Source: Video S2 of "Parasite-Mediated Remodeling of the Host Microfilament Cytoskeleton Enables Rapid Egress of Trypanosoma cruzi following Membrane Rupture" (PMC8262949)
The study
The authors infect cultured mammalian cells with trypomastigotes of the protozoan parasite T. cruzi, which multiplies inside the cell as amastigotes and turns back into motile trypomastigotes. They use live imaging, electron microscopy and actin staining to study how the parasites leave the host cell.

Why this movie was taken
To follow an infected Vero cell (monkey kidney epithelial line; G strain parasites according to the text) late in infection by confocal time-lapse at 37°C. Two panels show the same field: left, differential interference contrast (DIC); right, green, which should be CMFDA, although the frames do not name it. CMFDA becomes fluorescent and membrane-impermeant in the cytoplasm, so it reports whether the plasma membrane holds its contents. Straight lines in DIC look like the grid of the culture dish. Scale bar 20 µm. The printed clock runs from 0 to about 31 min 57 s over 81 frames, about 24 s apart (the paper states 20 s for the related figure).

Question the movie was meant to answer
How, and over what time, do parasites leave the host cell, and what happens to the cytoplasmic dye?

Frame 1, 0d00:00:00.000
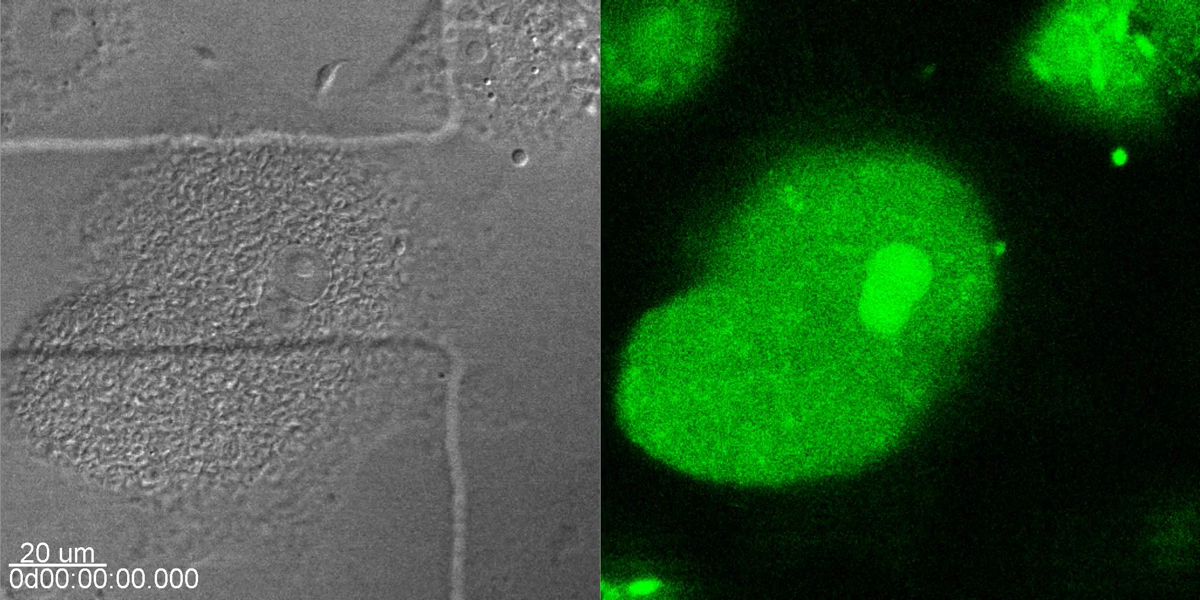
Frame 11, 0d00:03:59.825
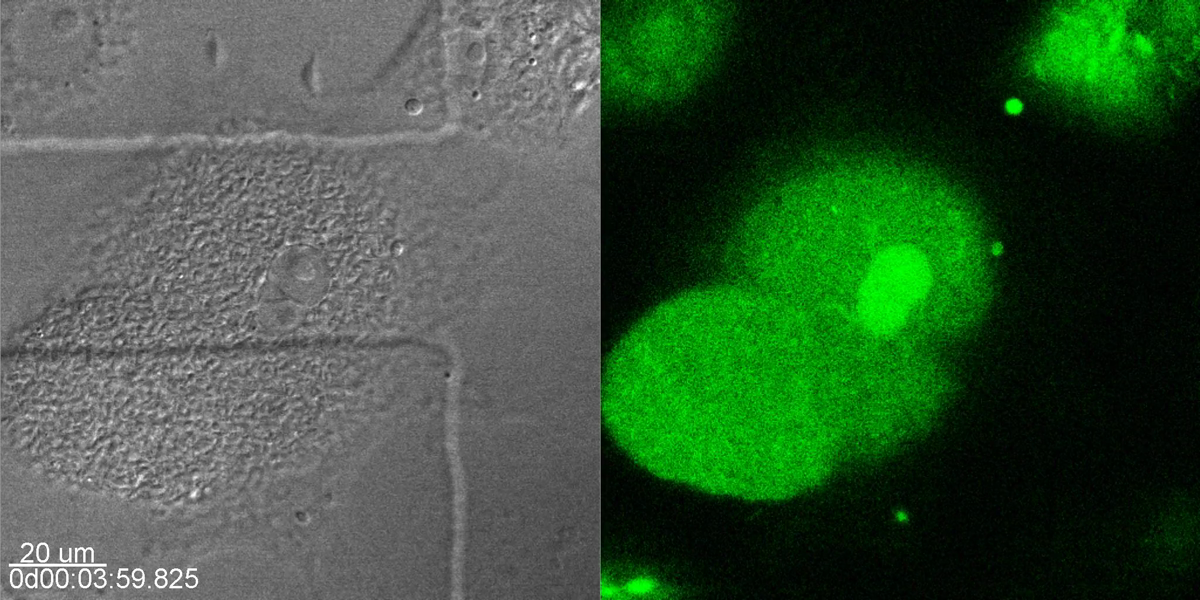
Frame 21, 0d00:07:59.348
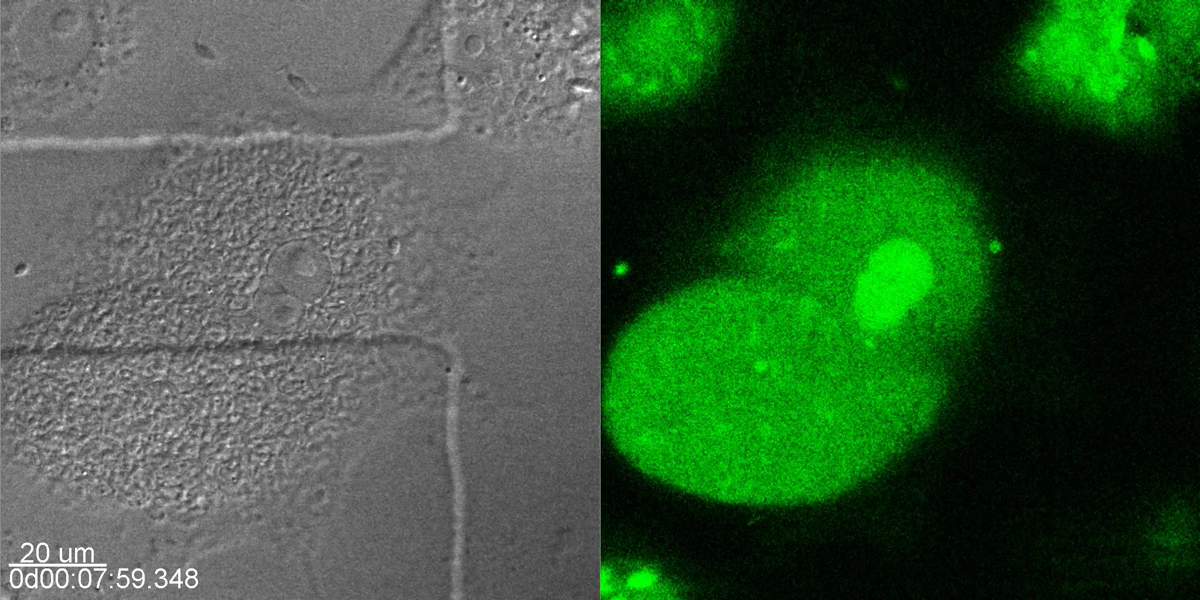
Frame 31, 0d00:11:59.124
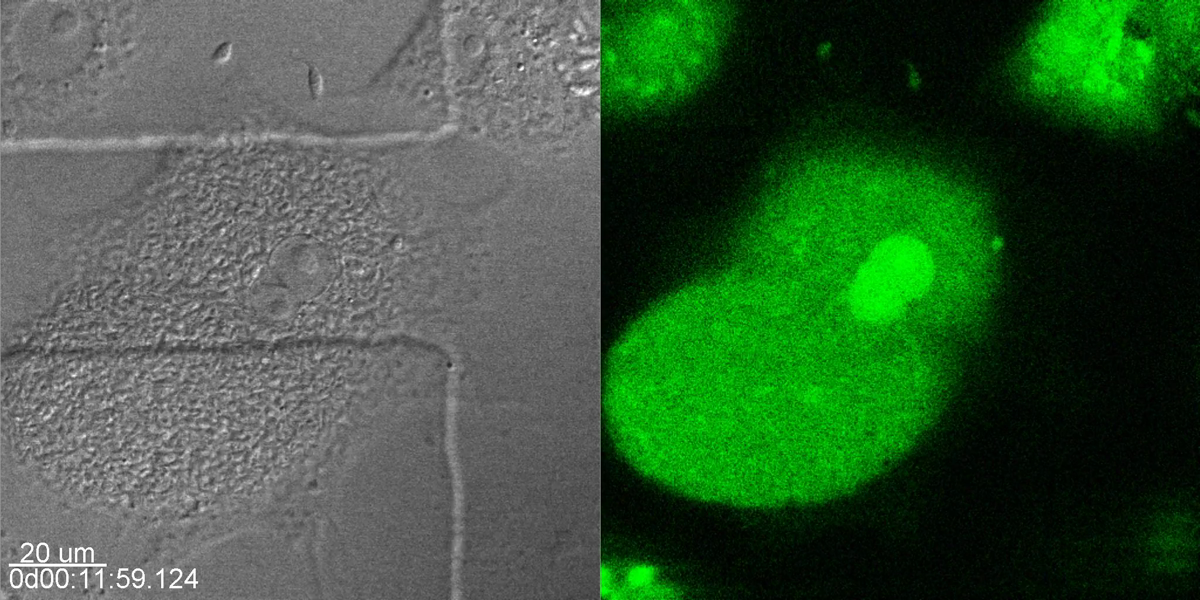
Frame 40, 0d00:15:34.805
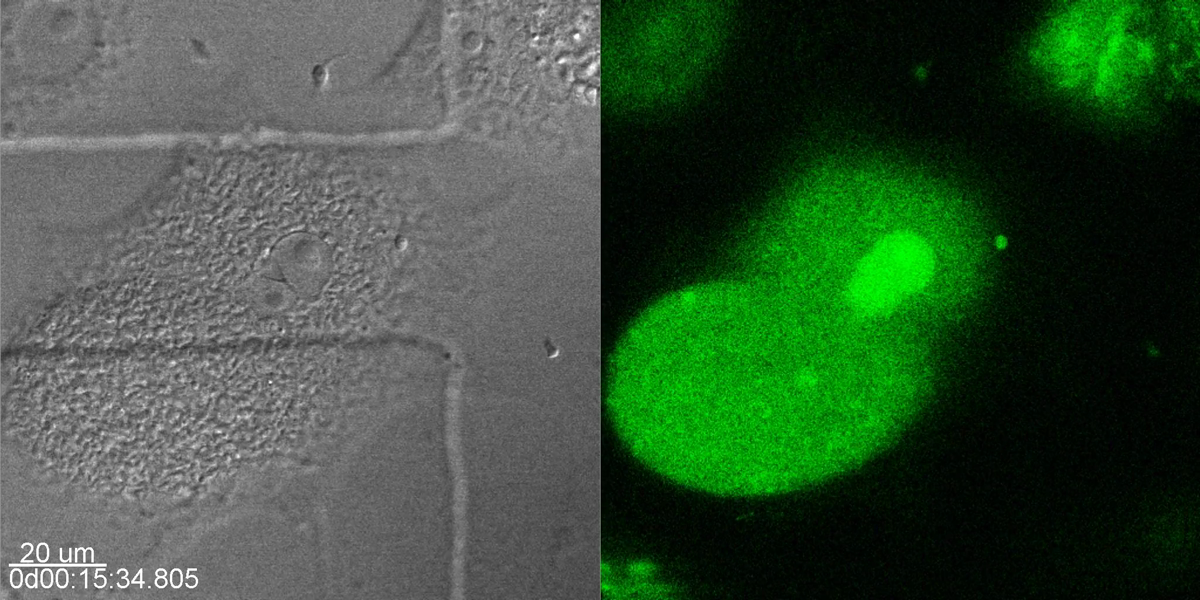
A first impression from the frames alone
The flank that draws in and becomes smooth-edged is the flank that later opens. In DIC the parasite mass withdraws from this flank, leaving a smooth concave border by about frame 23 that stays until frame 40. CMFDA recedes there too. At 15 min 58 s (frame 41, per the notes) parasites and dye are first lost on this same flank. Inference: local cortical retraction, detachment or loss of support could set the rupture site minutes ahead. In one cell the match could be chance.

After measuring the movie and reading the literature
Shrinking side burst first, but only here
In one infected cell the side that drew inward in the first minutes was also the side where parasites later burst out, but in two other filmed cells the bursting side was not the side that had drawn in.

Against the claim first: of three cells in which flank withdrawal and rupture side could both be measured, one fits (this movie, S2) and two do not (S3, S4). The idea that withdrawal forecasts the rupture site is not supported.

The observation itself stands. In S2 the upper-left edge of the dye-filled cytoplasm moved in by about 24 px (5 um), mostly in the first eight minutes, and stayed there. Focus jitter is a genuine hazard: the flank's brightness rises and falls with that of two unrelated neighbours (r 0.88, 0.85). Comparing only frames of similar focus still leaves 18 px, and the parasite texture in DIC moves too. At 15 min 58 s the parasites outside the old outline are concentrated on this flank, where the paper's Fig. 2A arrowhead marks the rupture.

The withdrawal is not an isolated local event. The nuclear lobe as a whole shrinks somewhat while the other lobe grows by about 14 px, as if contents shifted between lobes (inference). Nor is the opening confined to the withdrawn flank: the steepest dye loss is on the shoulder of the swollen lobe, which had expanded, and around the outline dye loss does not follow withdrawal. With extruded parasites as readout rho is 0.50, but rotating one pattern against the other gives P = 0.083, so this cell alone cannot establish the link.

Other cells decide it. In S3 the left side withdrew most, yet rupture came at the upper right, on a flank that had not withdrawn, as Fig. 3 marks. In S4, with focus corrected, the upper right withdrew most, whereas parasites left through the lower left and bottom, which had moved outwards; Figs. 4B and 5 mark the rupture there. S7 opens at its right end but its outline in the monolayer cannot be measured. S1 and S8 show no outward burst in the frames sampled. Two cells do not prove the reverse rule, and S2 contradicts it.

The source explains rupture through gradual loss of the actin cortex plus parasite motility, with the membrane intact until release. It marks rupture sites but does not discuss shape change ahead of them. Cortical detachment before exit is described for Plasmodium liver stages, cell-wide.

Seen: withdrawal, lobe swelling, rupture side. Untested: any cortical cause, since no actin or membrane marker or z-stack accompanies S2, and only three of the authors' 80 events can be measured here.

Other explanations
(a) Local cortical weakening, detachment or retraction sets the rupture site: about 7%. For: overlap in S2; actin cage absent at the S4 rupture site. Against: S3 and S4 go the other way; withdrawal in S2 plateaus about 8 min before rupture; Fig. 4B actin was imaged after egress and may be a consequence.
(b) Focus or cell-height change as sole cause of the withdrawal: about 4%. For: correlation 0.88 with neighbours. Against: focus-matched frames still show 18 px, the DIC edge moves, the other lobe expands. A purely local height change cannot be excluded.
(c) Geometry, the notch between lobes concentrating stress: about 4%. For: strongest dye loss is beside the notch. Against: S3 shows a clear notch only at frame 65, when parasites are already out.
(d) Raster scanning: unlikely; the front in frame 41 is diagonal, and the top, scanned first if scanning runs downwards (assumed), is most disrupted.
(e) The reverse rule (an outward-moving flank ruptures): seen weakly in S3 and S4, contradicted by S2; not claimed.

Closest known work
Nearest: PMC8262949 (opened; the source). Same: this cell, its rupture site, and missing actin cage at a rupture site after egress. Different: no shape change minutes ahead. PMC5388802 (opened at passages): Plasmodium liver-stage egress, live imaging shows cortical actin detaching from the host membrane with blebbing and rounding. Same: cortical failure around exit. Different: cell-wide, another parasite, no rupture-site prediction in the passages read. Not opened, search openings only: PMC5824807 (host red cell swells then ruptures in P. berghei gametocyte egress), PMC5612957 (red cell perforated shortly before egress), PMC13228002 (cysteine protease and T. cruzi egress). What is left as new: only an unreplicated shape change in one cell.

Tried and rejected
Withdrawal against dye loss in S2: no association. Withdrawal against extruded parasites in S2: rho 0.50, rotation P 0.083. Focus correction by neighbour brightness: withdrawal survives. Grid registration: no drift that explains it. DIC texture outline: agrees at the flank, unreliable at the right side. Late change in S2 (frames 36-40 minus 20-24): -16 px at 120 deg but also -15 px at 280 deg, so not unique to the rupture flank. S3 and S4, raw and focus-adjusted: contradict; several S3 sectors had no complete focus fit. S4 dye loss was cell-wide by the first frame after rupture, so its rupture side rests on extruded parasites and the paper's arrowheads. S7: dye falls first and most at the right end (log ratio -0.18 there against -0.01 at the left in frame 26), no large prior dye trend there (50.3 to 48.2), outline not measurable.

